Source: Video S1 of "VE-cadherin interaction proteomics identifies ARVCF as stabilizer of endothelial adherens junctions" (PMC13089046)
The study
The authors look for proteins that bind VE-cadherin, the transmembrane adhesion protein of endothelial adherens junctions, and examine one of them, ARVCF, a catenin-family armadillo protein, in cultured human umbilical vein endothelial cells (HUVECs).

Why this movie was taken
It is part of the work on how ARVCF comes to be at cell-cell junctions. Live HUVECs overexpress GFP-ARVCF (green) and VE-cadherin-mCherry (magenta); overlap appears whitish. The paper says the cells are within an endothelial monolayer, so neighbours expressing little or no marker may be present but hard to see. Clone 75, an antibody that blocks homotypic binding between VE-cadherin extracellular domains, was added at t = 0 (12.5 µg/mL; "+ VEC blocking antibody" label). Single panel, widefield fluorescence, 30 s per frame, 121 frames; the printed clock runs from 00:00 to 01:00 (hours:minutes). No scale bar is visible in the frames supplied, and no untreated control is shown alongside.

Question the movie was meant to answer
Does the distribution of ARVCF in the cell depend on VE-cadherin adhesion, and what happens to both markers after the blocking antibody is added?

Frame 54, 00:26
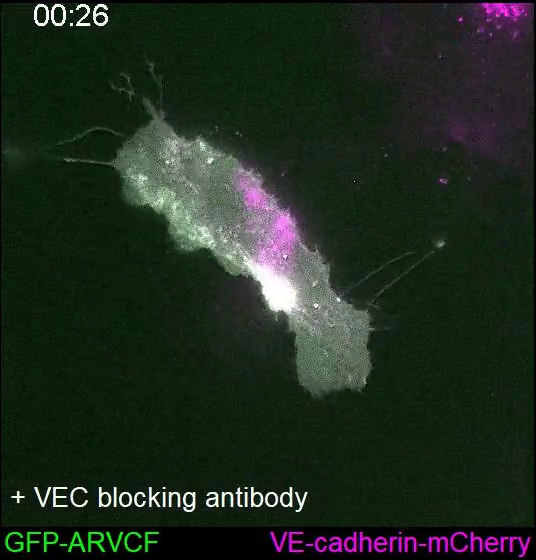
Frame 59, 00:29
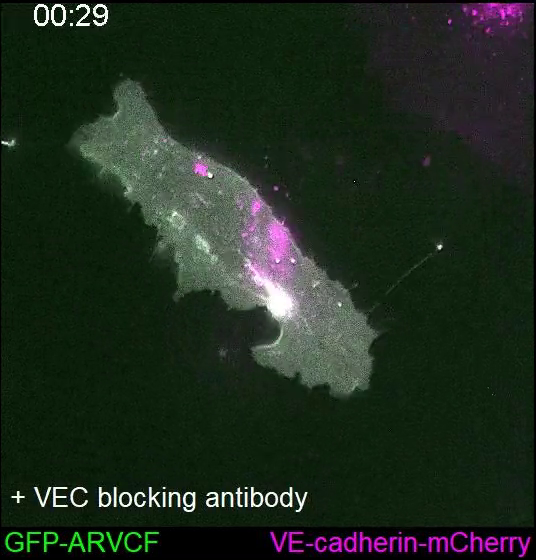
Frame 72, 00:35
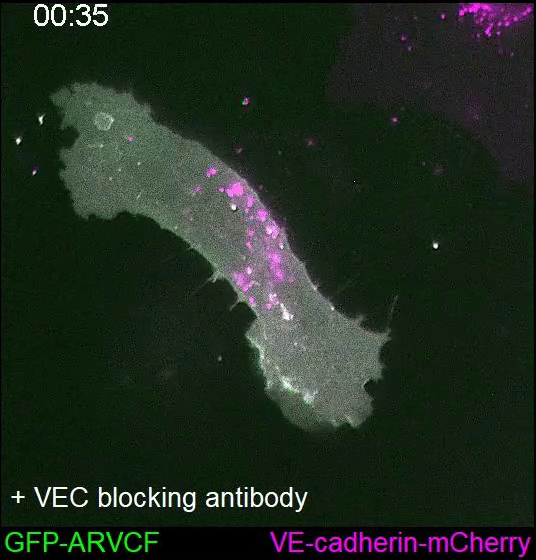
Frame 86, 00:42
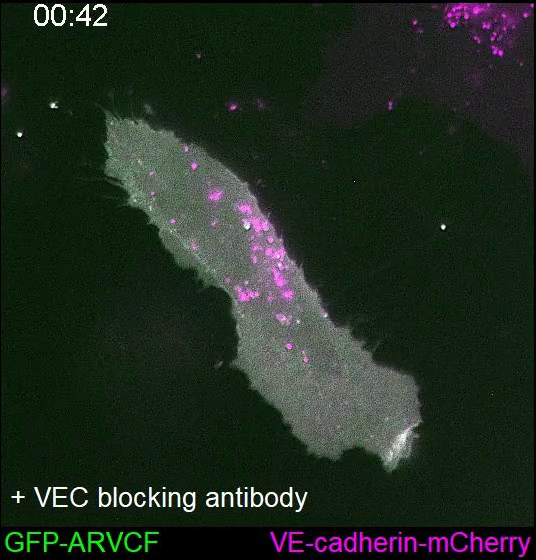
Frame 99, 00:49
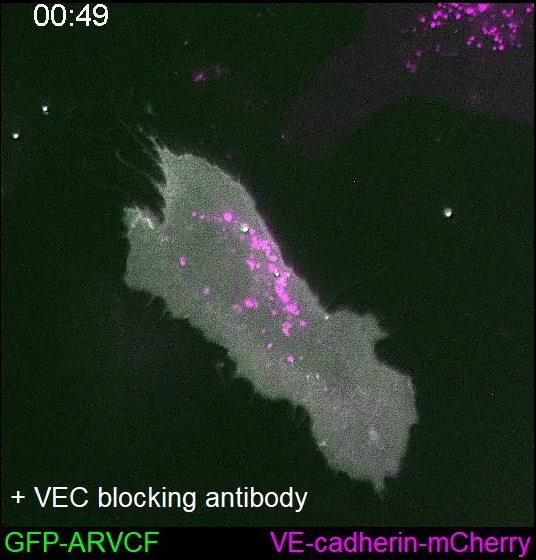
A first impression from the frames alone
Folded mass leaves a dual-marker residue that seems to become VE-cadherin-dominant. The bright mass does not simply vanish. The frames show a speckled residue carrying both markers at 00:32-00:37, and by about 00:41-00:44 what is left at that site looks more VE-cadherin-rich. I infer that part of the folded membrane was internalised and lost ARVCF, or that acid dimmed its GFP. That would catch in one cell a conversion toward the ARVCF-poor vesicles already present. Unfolding of the surface patch plus an incoming VE-cadherin vesicle could look the same.

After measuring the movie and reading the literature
Folded patch fades while cadherin vesicles crowd in
In the one cell filmed, a bright clump carrying an adhesion protein and its partner ARVCF first faded in both colours together, and then its site turned rich in the adhesion protein alone, at least partly because separate ARVCF-poor spots moved in; whether part of the clump also lost ARVCF could not be settled.

The test that would settle this finding could not be made: the residue's strand and the vesicles touching it are not resolved, no surface or organelle label exists, and there is one residue in one cell (n = 1). Two marks 4 px apart on the upper cluster at frame 70 read 0.42 and 0.98.

When clone 75 breaks VE-cadherin contacts, the cell edge folds back and both markers pile up into a bright mass. The first reader saw its residue turn from white to magenta and suggested that membrane was internalised and lost ARVCF, or that acid dimmed its GFP.

The colour change is real. The GFP/mCherry ratio at the site falls from about 0.9 to about 0.25 between frames 66 and 84. Whole-cell drift is about 15%, too little to explain it.

Two things are superimposed. The mass first fades in both colours: frames 66 to 75 lose about 69% of GFP and 60% of mCherry in a tight box, with the core ratio at 0.87-0.91 until frame 73. Unfolding would do this, but is inferred. Then mCherry-only vesicles, adjacent since frames 69-70, move in; one reaches the core at frames 76-79, and total mCherry in the box rises by about 3,700 over frames 76-81 and 5,500 over 86-91, so there is net arrival. Dual spots elsewhere mostly stay dual: 36 of 46 tracks. I put arrival plus dispersal as the main explanation at about 0.60.

Several measurements go the other way. The core ratio is already 0.81-0.83 at frames 74-75, before visible contact, and recovers only to 0.64-0.76 afterwards. Core GFP falls from 84 to 48 over frames 73-79 while mCherry barely changes. White pixels lost about 4,600 units at frames 76-81, enough to supply much of the magenta gain. The upper-cluster track declines from 1.0 to about 0.5 and lower with mCherry kept, though it hops between neighbours at frames 71-73. Ten of 46 dual tracks did not end dual, and intermediate spots became more common. Partial ARVCF loss therefore stays at about 0.28. Acid quenching is unlikely because ARVCF faces the cytoplasm (established knowledge).

Figure 4A prints both endpoints in separate channels; the text found says only that junctional ARVCF is perturbed. Companion movies lack the second marker and antibody. The nearest paper opened, PMC3511384, shows p120 and E-cadherin separating as E-cadherin is internalised. What remains new is the ARVCF pairing and timing in one cell, without proof of conversion.

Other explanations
1) Part of the mass loses ARVCF while keeping VE-cadherin: about 0.28 as a real component. For: upper-cluster track (frames 63-93) and the core's early ratio fall; 7 of 46 dual tracks end intermediate; a track from frame 105 falls from about 1.1 to about 0.5 with mCherry steady. Against: the upper-cluster track hops from a white tip toward the magenta blob at frames 71-73, so its identity is not secure; 36 of 46 dual tracks do not change. Internalisation itself is untested.
2) Acid quenching of GFP: about 0.04. ARVCF and its GFP face the cytoplasm (established knowledge), so acid inside a vesicle should not reach them. Not tested here.
3) Bleaching, display drift, clipping or chroma bleed alone: about 0.08. Drift is too small and neighbouring dual dots stay white, but clipping and colour blur affect the early frames and mixed pixels.

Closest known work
Nearest opened: PMC3511384 (passages). E-cadherin in MDCK: loss of Scribble weakens E-cadherin/p120 binding, p120 moves to the cytoplasm and E-cadherin is internalised. Same: a juxtamembrane catenin and internalised cadherin separate. Differs: cadherin, catenin, cell, trigger, and no live tracking of a folded patch.
PMC13089046 (source, opened in passages): same cell and stills; ARVCF binds the VE-cadherin juxtamembrane domain used by p120; no residue analysis in passages read.
PMC6510885 (passages): HUVEC VE-cadherin antibody uptake into Rab4/Rab7 vesicles; no ARVCF in passages read.
PMC11532153 (passages): review; p120 reduces cadherin endocytosis.
Xiao 2005 (p120 and VE-cadherin endocytosis) was seen only as a citation; three ids guessed from memory were not in the collection.
What is left as new: only the ARVCF/VE-cadherin pairing and the live timing, in one cell, and without proof of conversion.

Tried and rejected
Single-disc ratio over time reads as conversion if taken alone; not accepted as proof because separate vesicles enter the disc. Large box leaked vesicles through its upper edge; replaced by a tight but still fixed box, which a neighbouring vesicle also enters late. My earlier claim that remaining dual pixels could not have supplied the magenta gain holds for net mCherry only, not for the whole gain at 76-81; narrowed. Three of 46 dual tracks ended below 0.35: the one from frame 89 jumps repeatedly between white and magenta neighbours (98-99, 109-111), so it is a linking swap; the upper-cluster and frame-105 tracks are not explained away. In a check one track had mCherry leaping from 26 to 95, also a swap. 17 of 23 tracks starting magenta ended magenta, 5 intermediate and 1 dual, which shows how often linking or mixing errors occur. Number of mCherry-dominant spots did not rise (13 at frame 66, 11 at 120), but spots of intermediate ratio rose from 4-5 (62-66) to 12 (120), which could be conversion or mixing. One script returned nothing.

